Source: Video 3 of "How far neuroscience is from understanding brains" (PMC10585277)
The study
A hypothesis and theory article on obstacles to understanding brains. It uses earlier recordings from the visual cortex of isoflurane-anaesthetised ferrets to discuss how activity changes across cortical space and time.

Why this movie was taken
It shows the cortical response of a ferret while an object moves downwards in the field of view, starting at time 0 ms. It is a three-dimensional surface view of the time derivative of the voltage signal, which reports membrane potential changes across the cortex. Orange to red means excitation (net depolarising change); dark green to blue means inhibition. The colour bar runs from -0.0501 to 0.0343 (units not given). The single panel covers visual areas 17, 18, 19 and 21, in that order from the top; borders are not drawn. Surface relief probably follows the same signal, but this is not stated. The printed clock t runs from 8.6 to 781.8, evidently in ms. No spatial scale is given.

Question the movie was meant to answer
How are excitation and inhibition distributed over these visual areas, and how do they change over time, while an object moves through the field of view?

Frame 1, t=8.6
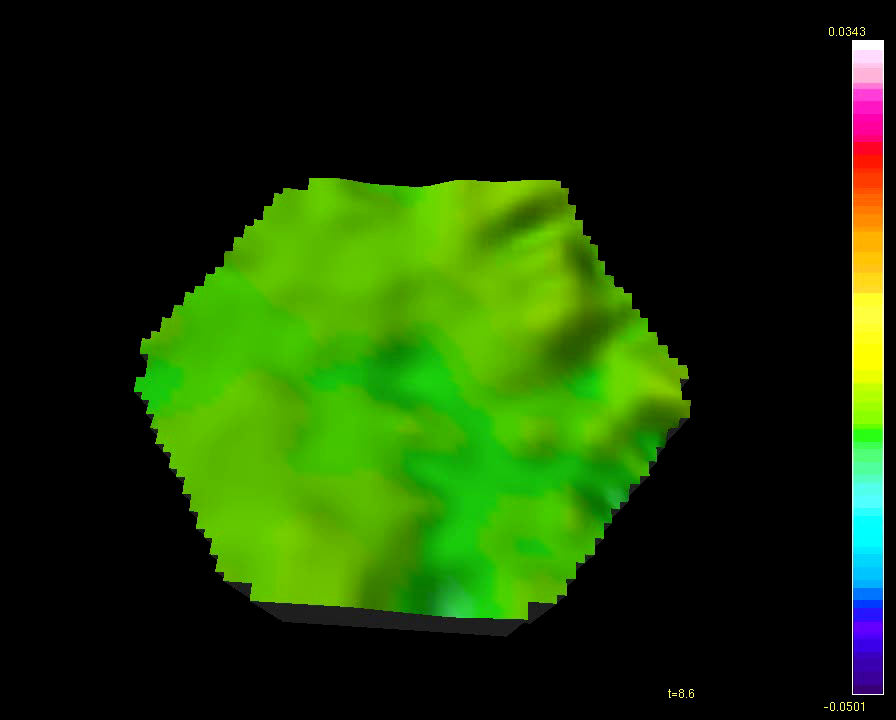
These are four neighbouring visual areas of an anaesthetised ferret, 17, 18, 19 and 21, each holding a map of visual space. Retinal signals reach cortex through the thalamus. From other work, excitatory neurons then spread activity within each area and between areas through feedforward and feedback axons, while local inhibitory neurons restrain it. The voltage signal pools membrane potential over many neurons, mostly dendrites and unmyelinated axons in the upper layers (PMC5360108). Its time derivative shows where that population is depolarising or moving the other way. A fall could be active inhibition or simply fading excitation. The experiment asks how a downward-moving object engages these maps in space and time.

At 8.6 ms the cortex is most likely still at rest, because retinal transduction and thalamic relay usually take several tens of milliseconds. All four areas share almost the same rate, about -0.015 on the bar, varying only by about 0.001 from place to place, so the faint patches are probably spontaneous fluctuation or noise. Resting cortex is unlikely to be repolarising everywhere at once, so the printed zero probably isn't the cortex's own balance point. In this laboratory's work, net excitation and inhibition are judged against the pre-stimulus baseline (PMC3691547), so later rates are best compared with this resting level.

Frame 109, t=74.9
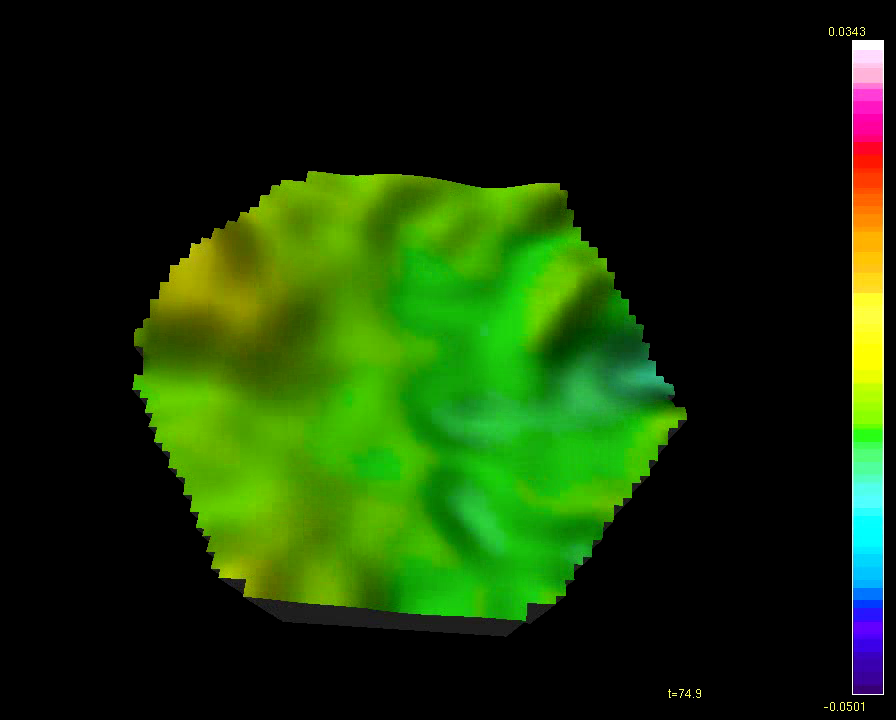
The cortex is leaving rest and splitting into two opposite tendencies. On one flank, probably near the 17/18 border, neurons begin to depolarise: the rate of change starts rising around 50 to 53 ms and spreads inward by 75 ms. It is then roughly 0.009 above rest, though still below the printed zero. In other recordings, thalamic input reaches ferret cortex within several tens of milliseconds, so this is probably the first response to the object, at the part of the map representing its starting position. The inward spread probably combines overlapping thalamic input with horizontal axons. Still, the rise is weak and borders the edge of the field, so an ongoing fluctuation remains possible.

Over the same period, the opposite flank dips a little below rest along a band running inward. Inhibition driven from the active zone could do this, but so could fading spontaneous excitation. From about 72 ms the 19/21 end also begins to rise, some 20 ms after 17/18, which fits feedforward drive but is still faint.

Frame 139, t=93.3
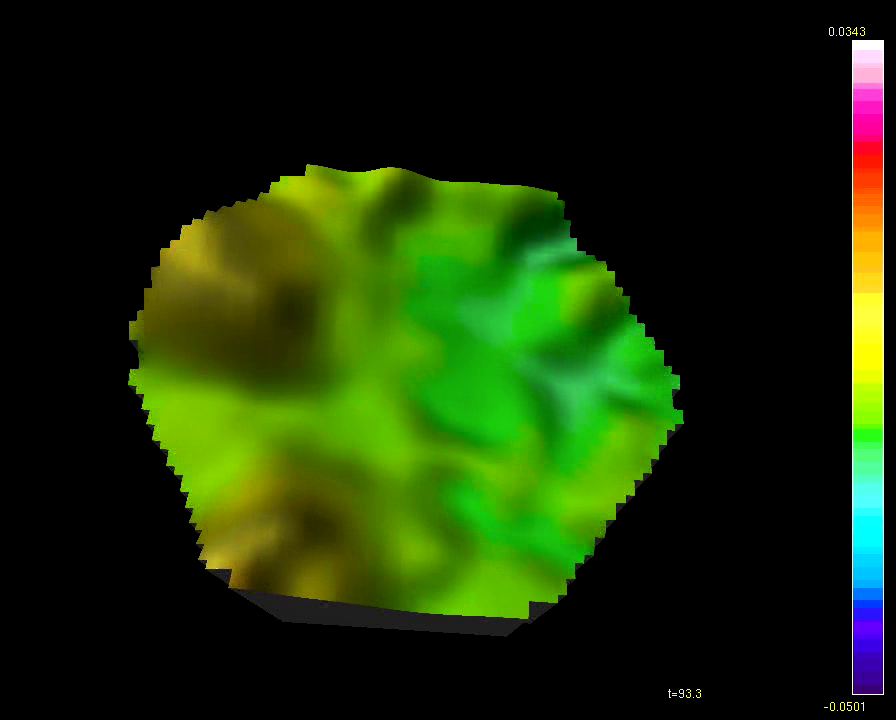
The object response now has two active sites. Neurons around the 17/18 border keep depolarising as their zone spreads inward, which makes a stimulus response more likely than a passing fluctuation. The faint rise toward area 21 strengthens steadily into a second focus, probably near the 19/21 border, and both foci now reach about the printed zero, roughly 0.015 above rest.

These areas hold matching maps, so both foci probably represent the same object. The second focus starts roughly 20 ms after the first but climbs faster, so the gap has nearly closed by 93 ms. A short lag fits feedforward axons from 17/18, and other ferret recordings report about 8 ms between these areas (PMC5360108), although parallel thalamic input could also drive it. The cortex between them is only beginning to rise, from the sides next to each focus, so excitation seems to reach the higher areas by long-range axons rather than as one continuous wave.

On the opposite flank, the dip below rest weakens at the outer margin while patches persist further in. That looks more like shifting background than growing inhibition.

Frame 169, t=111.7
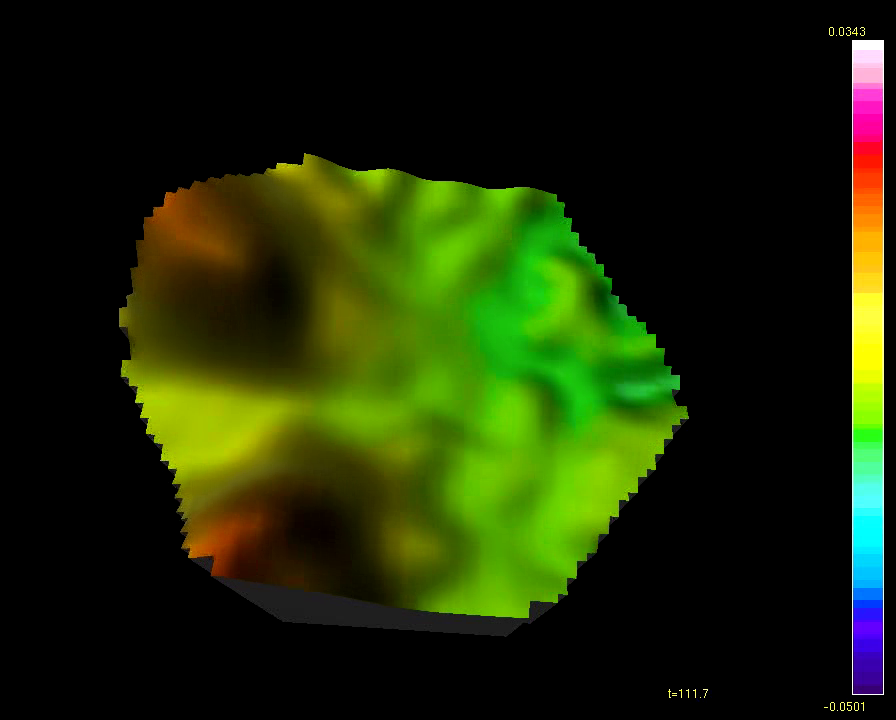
Both populations depolarise faster now, so the response to the object is still building at the 17/18 and 19/21 sites together. Their rates of change move clearly above the printed zero. The 19/21 focus, which started later, now matches or slightly exceeds the first. Such a steep climb suggests local recurrent excitation amplifying the incoming drive, with inhibition not yet winning. The dark flanks of each peak are surface shading, not inhibition.

The cortex between the foci now joins in. A weak rise spreads into it from each focus, and the two fronts meet about midway, beginning around 104 ms. Horizontal axons, or axons running between the areas, could carry this. In other ferret recordings feedback moves from 19/21 toward 17/18 at around 120 ms or slightly later (PMC3691547), but the spread here comes from both sides, so it doesn't show a one-way wave.

The opposite margin, which had dipped slightly, returns toward rest. Inhibition surrounding the foci would be expected to deepen instead, so spreading subthreshold excitation or background drift fits better.

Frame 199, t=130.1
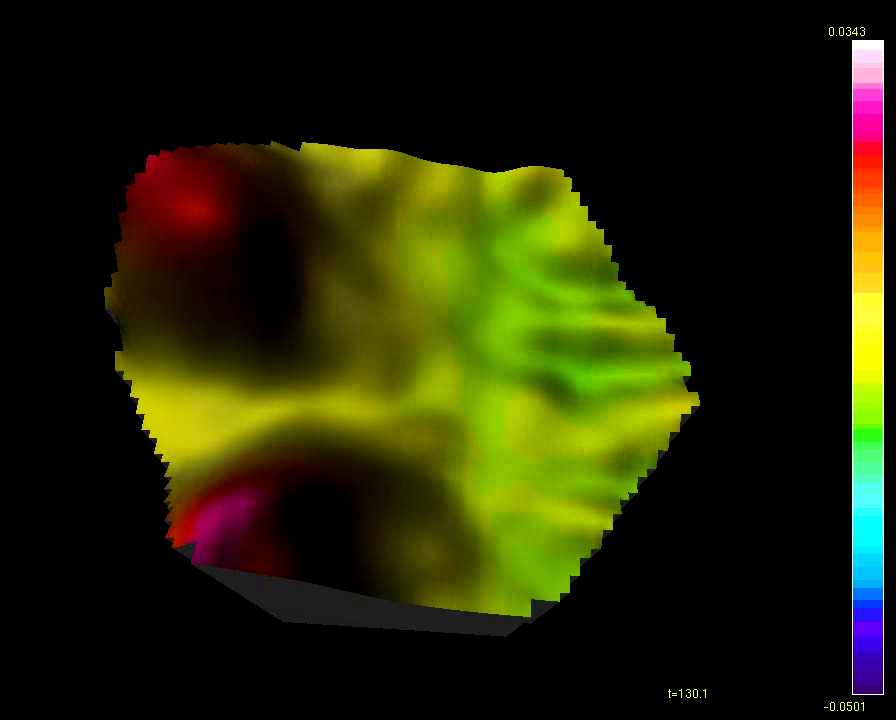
Both object-driven populations still climb steeply, so excitation continues to outrun inhibition at the 17/18 and 19/21 sites. Their rates of change rise to about 0.02, and the 19/21 focus now leads by a small margin. A later start followed by a steeper rise would fit neurons in 19/21 pooling converging feedforward input, probably amplified by recurrent excitation. Returning feedback may help sustain the climb in 17/18, but I see no one-way wave travelling between the areas.

The cortex between the foci keeps rising, to roughly 0.01 above rest along a strip reaching inward, which supports weak, subthreshold input there without making it a third focus.

The opposite flank leaves its dip and is above rest by 130 ms. That argues further against inhibition surrounding the foci at this stage. Because the shift reaches distant cortex almost together, widespread input or background drift is likelier than slow horizontal spread.

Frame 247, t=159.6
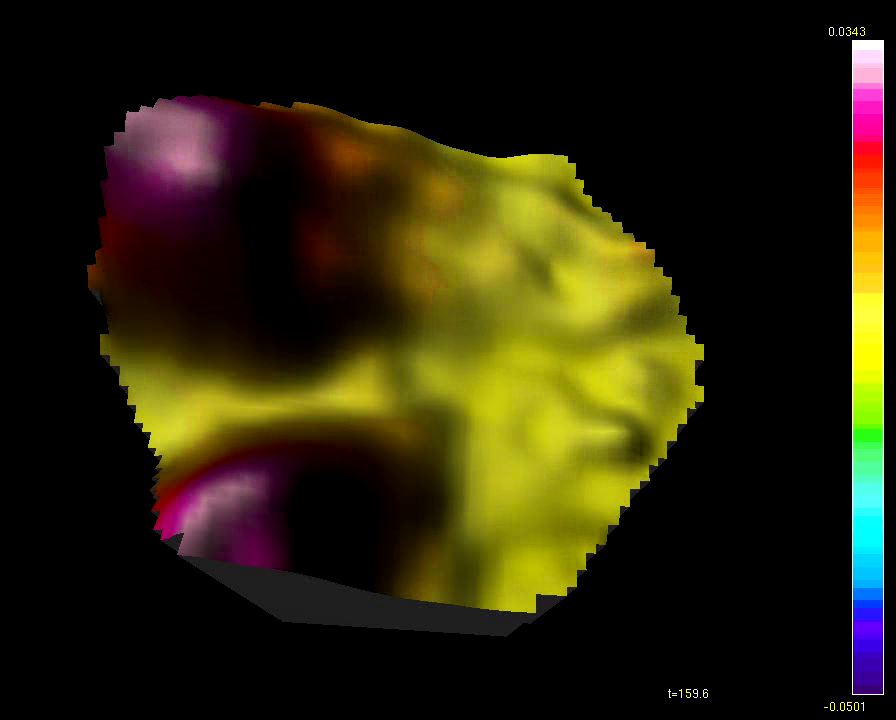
The 17/18 population keeps climbing and catches the 19/21 focus, which had led it only slightly, so both are near the top of the scale by 159.6 ms. The 19/21 neurons rise quickly until about 150 ms and then gain little, so they are still depolarising fast but no longer accelerating, probably because inhibition and reduced driving force begin to balance recurrent excitation. The 19/21 lead was therefore small and temporary. The continued climb in 17/18 fits feedback from 19/21 arriving on top of thalamic input, but stronger local recurrence would look the same.

Depolarisation also extends inward through 17/18: neurons beside the focus exceed the printed zero from about 145 ms, then patches further along follow. Horizontal axons could carry the nearest part. Distant cortex in all four areas, however, rises almost together between about 130 and 147 ms, which broad feedback, shared thalamic input or background activity explains better than a slow wave. The peaks haven't moved, and the strip between them stays near the printed zero, so they remain separate. No area is below rest, leaving no sign of net inhibition.

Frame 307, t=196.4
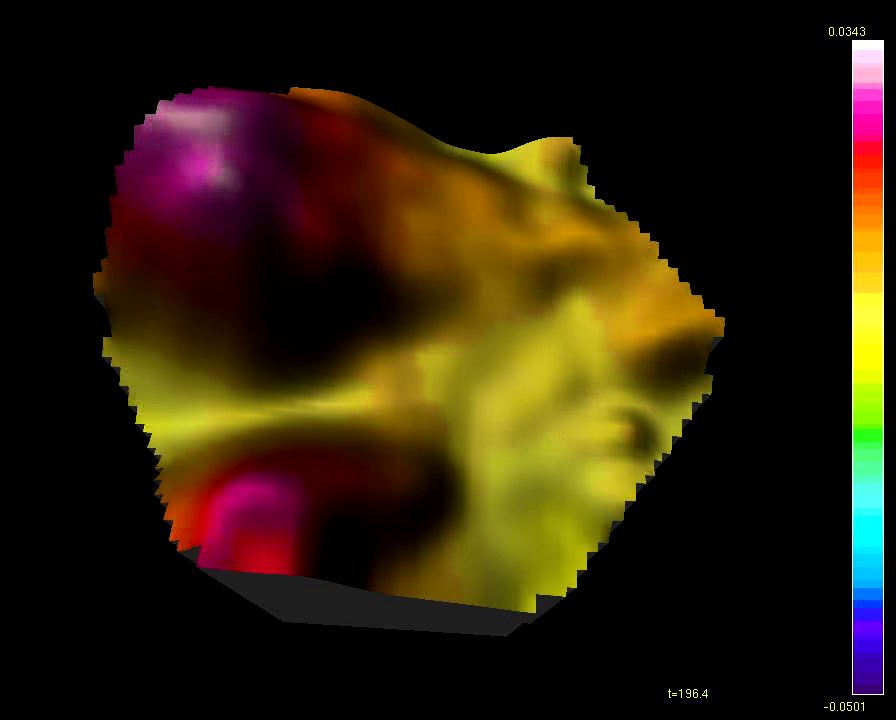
Excitation now engages almost the whole field, strongest in 17/18, while the 19/21 population is already slowing. From about 165 ms, neurons beyond the 17/18 focus rise above the printed zero in two directions: outward from the focus and inward from a separate site at the opposite margin. These merge by about 180 ms into a band across the map. The separate start weakens my earlier idea that horizontal axons alone carry the spread. In ferrets viewing a similar moving bar, a band of depolarisation runs along the 17/18 border ahead of the bar at about 170 to 205 ms, after activity returns from 19/21 (PMC3691547). This band fits that closely, though ongoing activity isn't excluded. The object's main focus stays put, so this is probably weak, subthreshold recruitment.

The 19/21 rate declines steadily, and the 17/18 peak holds until about 184 ms before easing. Both populations still depolarise, only less steeply, as inhibition and shrinking driving force catch up with excitation. Cortex between the foci is also well above rest, and about nine-tenths of the field lies above the printed zero by 185 ms, so net inhibition is still not evident.

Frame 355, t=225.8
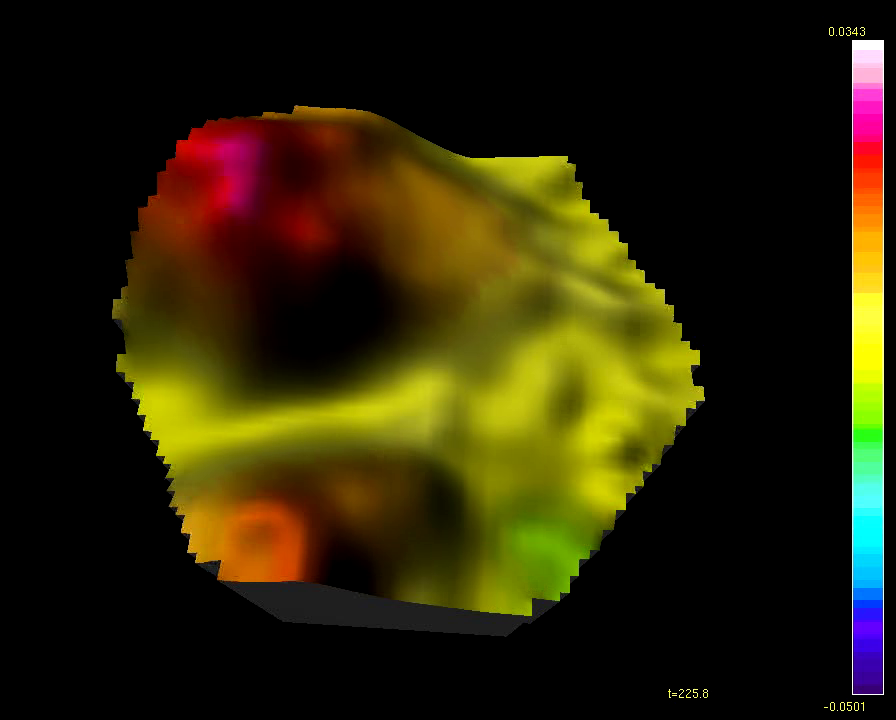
The first surge of excitation is now being reined in across all four areas. The 19/21 neurons, which slowed first, keep slowing, and their rate of change drops steadily to modestly above the printed zero. The 17/18 population slows later and stays the faster of the two. Both still depolarise toward a plateau, probably as local inhibition and synaptic depression catch up with recurrent excitation.

In 17/18, the opposite margin falls most of the way back from about 205 ms, and the band shrinks toward the focus. Neurons there depolarise far more slowly but need not have lost what they gained. This brief recruitment fits a passing feedback or background input better than lasting recruitment of the object's future path. Neurons at the focus's outer edge slow before those just inside, so the maximum sits slightly further inward, too small a shift to call tracking.

Beyond the 19/21 focus, a far patch falls furthest, from about 211 ms, yet only toward its resting rate. Losing the broad input explains this without active inhibition, and no area is below rest.

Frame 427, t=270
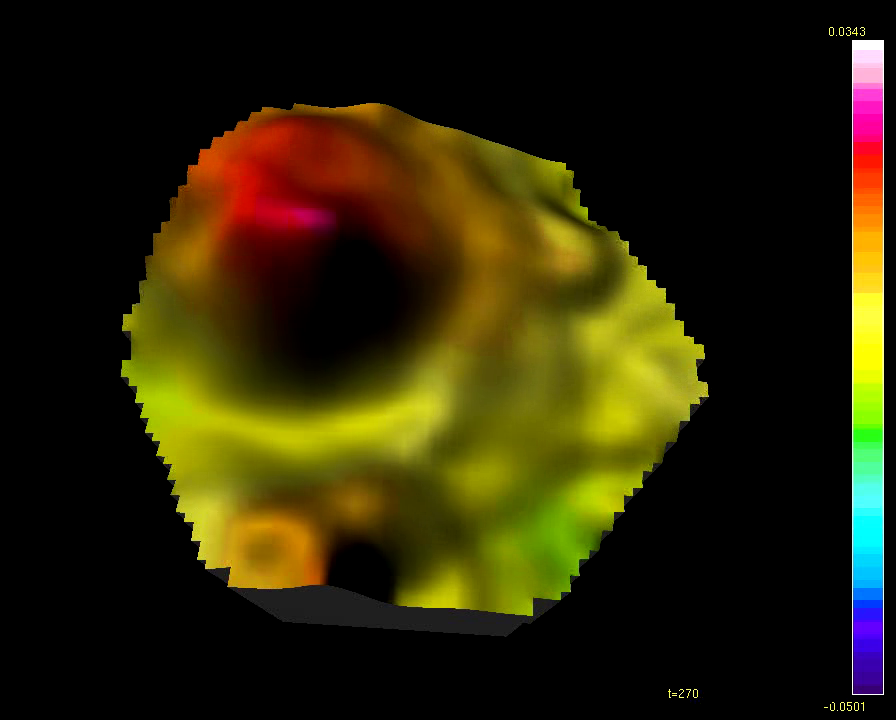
The 17/18 response is now moving through the map: its fastest depolarisation passes from the first site to neurons further inward and toward area 19. The outer neurons slow from about 233 ms, while a neighbouring group already rising beside them accelerates, most clearly after 255 ms, and leads by 270 ms. This shift is large enough to make tracking plausible, and its direction matches other ferret recordings, where a downward-moving bar shifts activity medially along the 17/18 border (PMC3691547). Successive thalamic input as the object moves down, helped by horizontal axons or feedback, could produce this handover. The first site keeps depolarising, so excitation spreads inward rather than leaving it.

Further ahead, the above-zero zone widens, and a small patch near the opposite margin rises from about 255 ms, probably weak subthreshold recruitment.

The 19/21 population slows further, then levels off modestly above the printed zero after about 248 ms, with its inner edge among the fastest parts. The far patch and the strip between the foci come closest to rest without passing below it, so they have lost excitation but show no net inhibition.

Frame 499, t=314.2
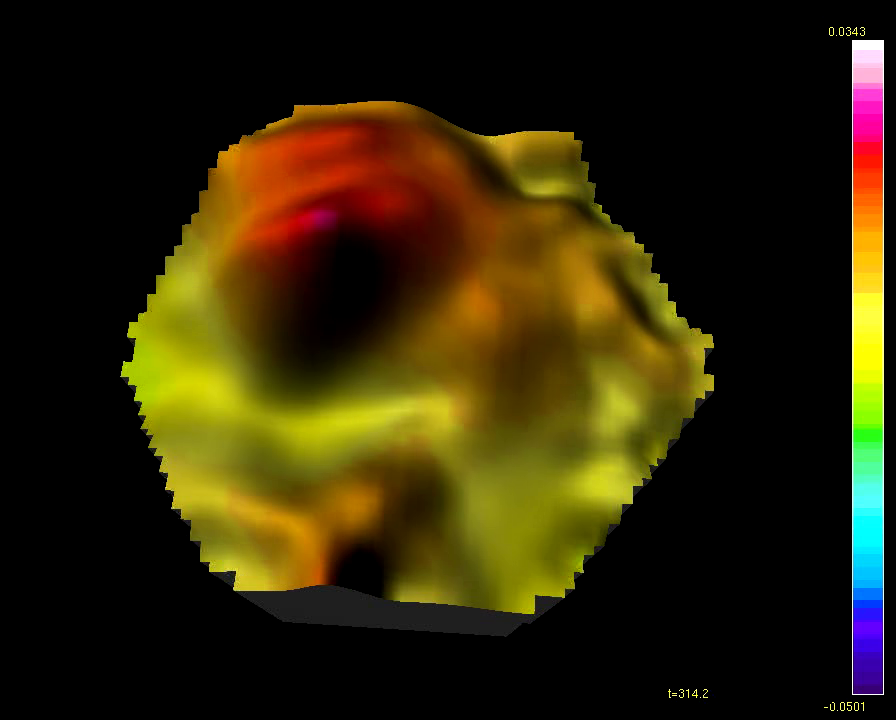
Excitation now spreads far ahead of the object's focus, recruiting most of the cortex on the inward side of the 17/18 response. Two groups ahead of it, one beside the focus and one near the opposite margin, strengthen separately from about 277 ms and join by about 300 ms. Neurons at the far margin then rise above the printed zero. Joining from separate sites fits broad feedback or preactivation along the object's future path better than a single horizontal wave, though ongoing activity remains possible. I called the earlier recruitment here brief; its return on a larger scale makes a link to the moving object more plausible.

The fastest depolarisation eases slightly and reaches further inward as neurons at the outer edge slow, so the handover continues, but gradually.

The 19/21 response stays modest, its outer part weakening while its inner part widens. The far patch beyond it gains speed again as this wider recruitment arrives, and the strip between the foci stays moderately above rest.

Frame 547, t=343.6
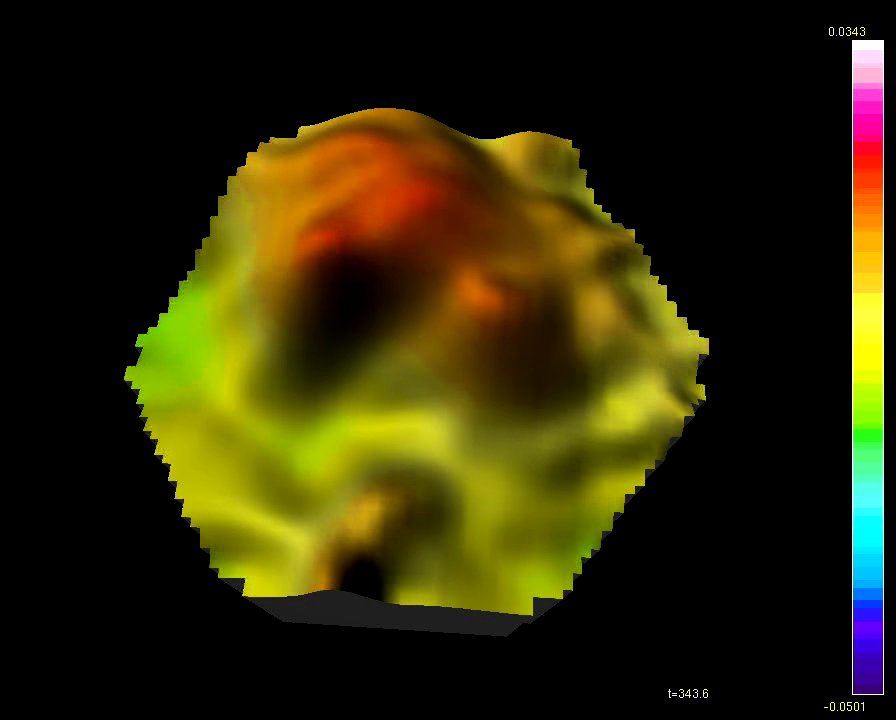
Excitation is now slowing behind the object's 17/18 response while its lead passes further inward. The outer neurons lose most of their speed: their rate drops from the upper range to moderately above the printed zero. Neurons further inward slow less and lead by about 340 ms, so the handover continues mainly because the trailing side decays, not because a new surge starts.

One group ahead of the focus does gain. It sharpens into a small, separate focus from about 323 ms, then holds, while the far margin falls back toward the printed zero. Broad recruitment has thus narrowed to a local site, which fits feedback or horizontal input to part of the object's future path, though ongoing activity could do this too.

Behind and beside the main focus, the near margin falls steadily and is close to its resting rate by 343.6 ms; a patch between the foci follows partway from about 338 ms. Fading input after the response passes is enough to explain this, since nothing drops below rest, though local inhibition may speed the return. The 19/21 response shrinks to a small core, with its flanks losing most of their excitation.

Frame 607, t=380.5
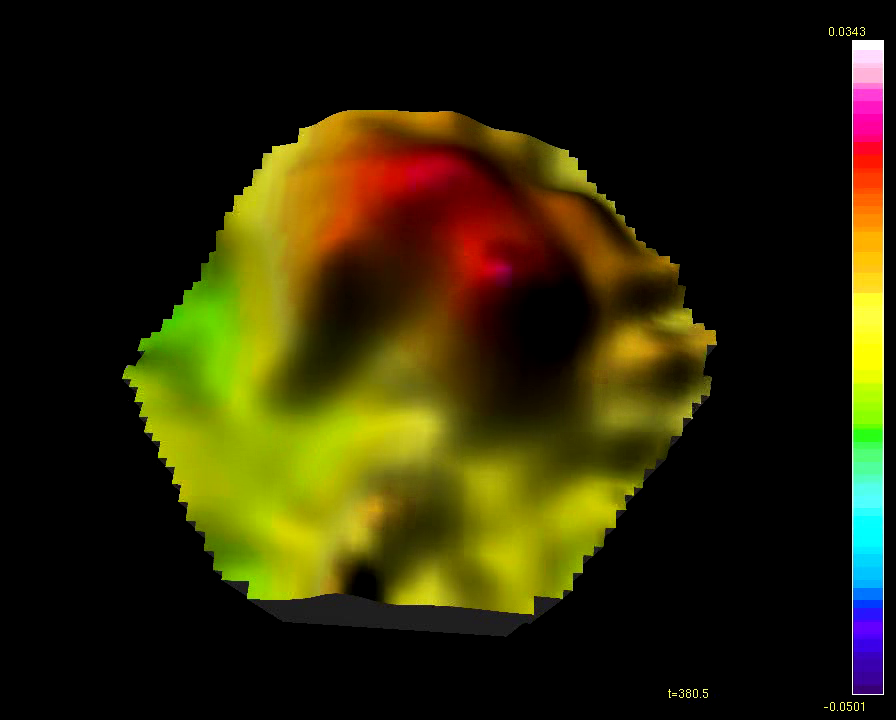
The object's response enters a second surge inside 17/18, and this time excitation builds at the front while it drains from the rear. The leading inward neurons start accelerating again around 356 ms, and their rate of change is well up the scale by 380 ms. My last note credited the handover mainly to trailing decay; fresh recruitment now clearly adds to it.

The small focus ahead accelerates alongside, steepest after about 368 ms, and the cortex between fills in to make one continuous band. Both sites grow in place, so no single peak runs from one to the other, although the response as a whole keeps shifting inward. Earlier depolarisation ahead may have primed these neurons for new thalamic input, with recurrent and horizontal excitation joining them, but the object's mapped position isn't shown. The far margin dips, then rises above the printed zero after about 370 ms.

The outer rear edge slows further, and the near margin returns to its resting rate by about 356 ms and stays there. That is the end of excitation rather than evidence of inhibition. The patch between the foci eases after about 368 ms while still above rest. The 19/21 core weakens until about 365 ms and then barely recovers, so it has hardly joined this surge yet.

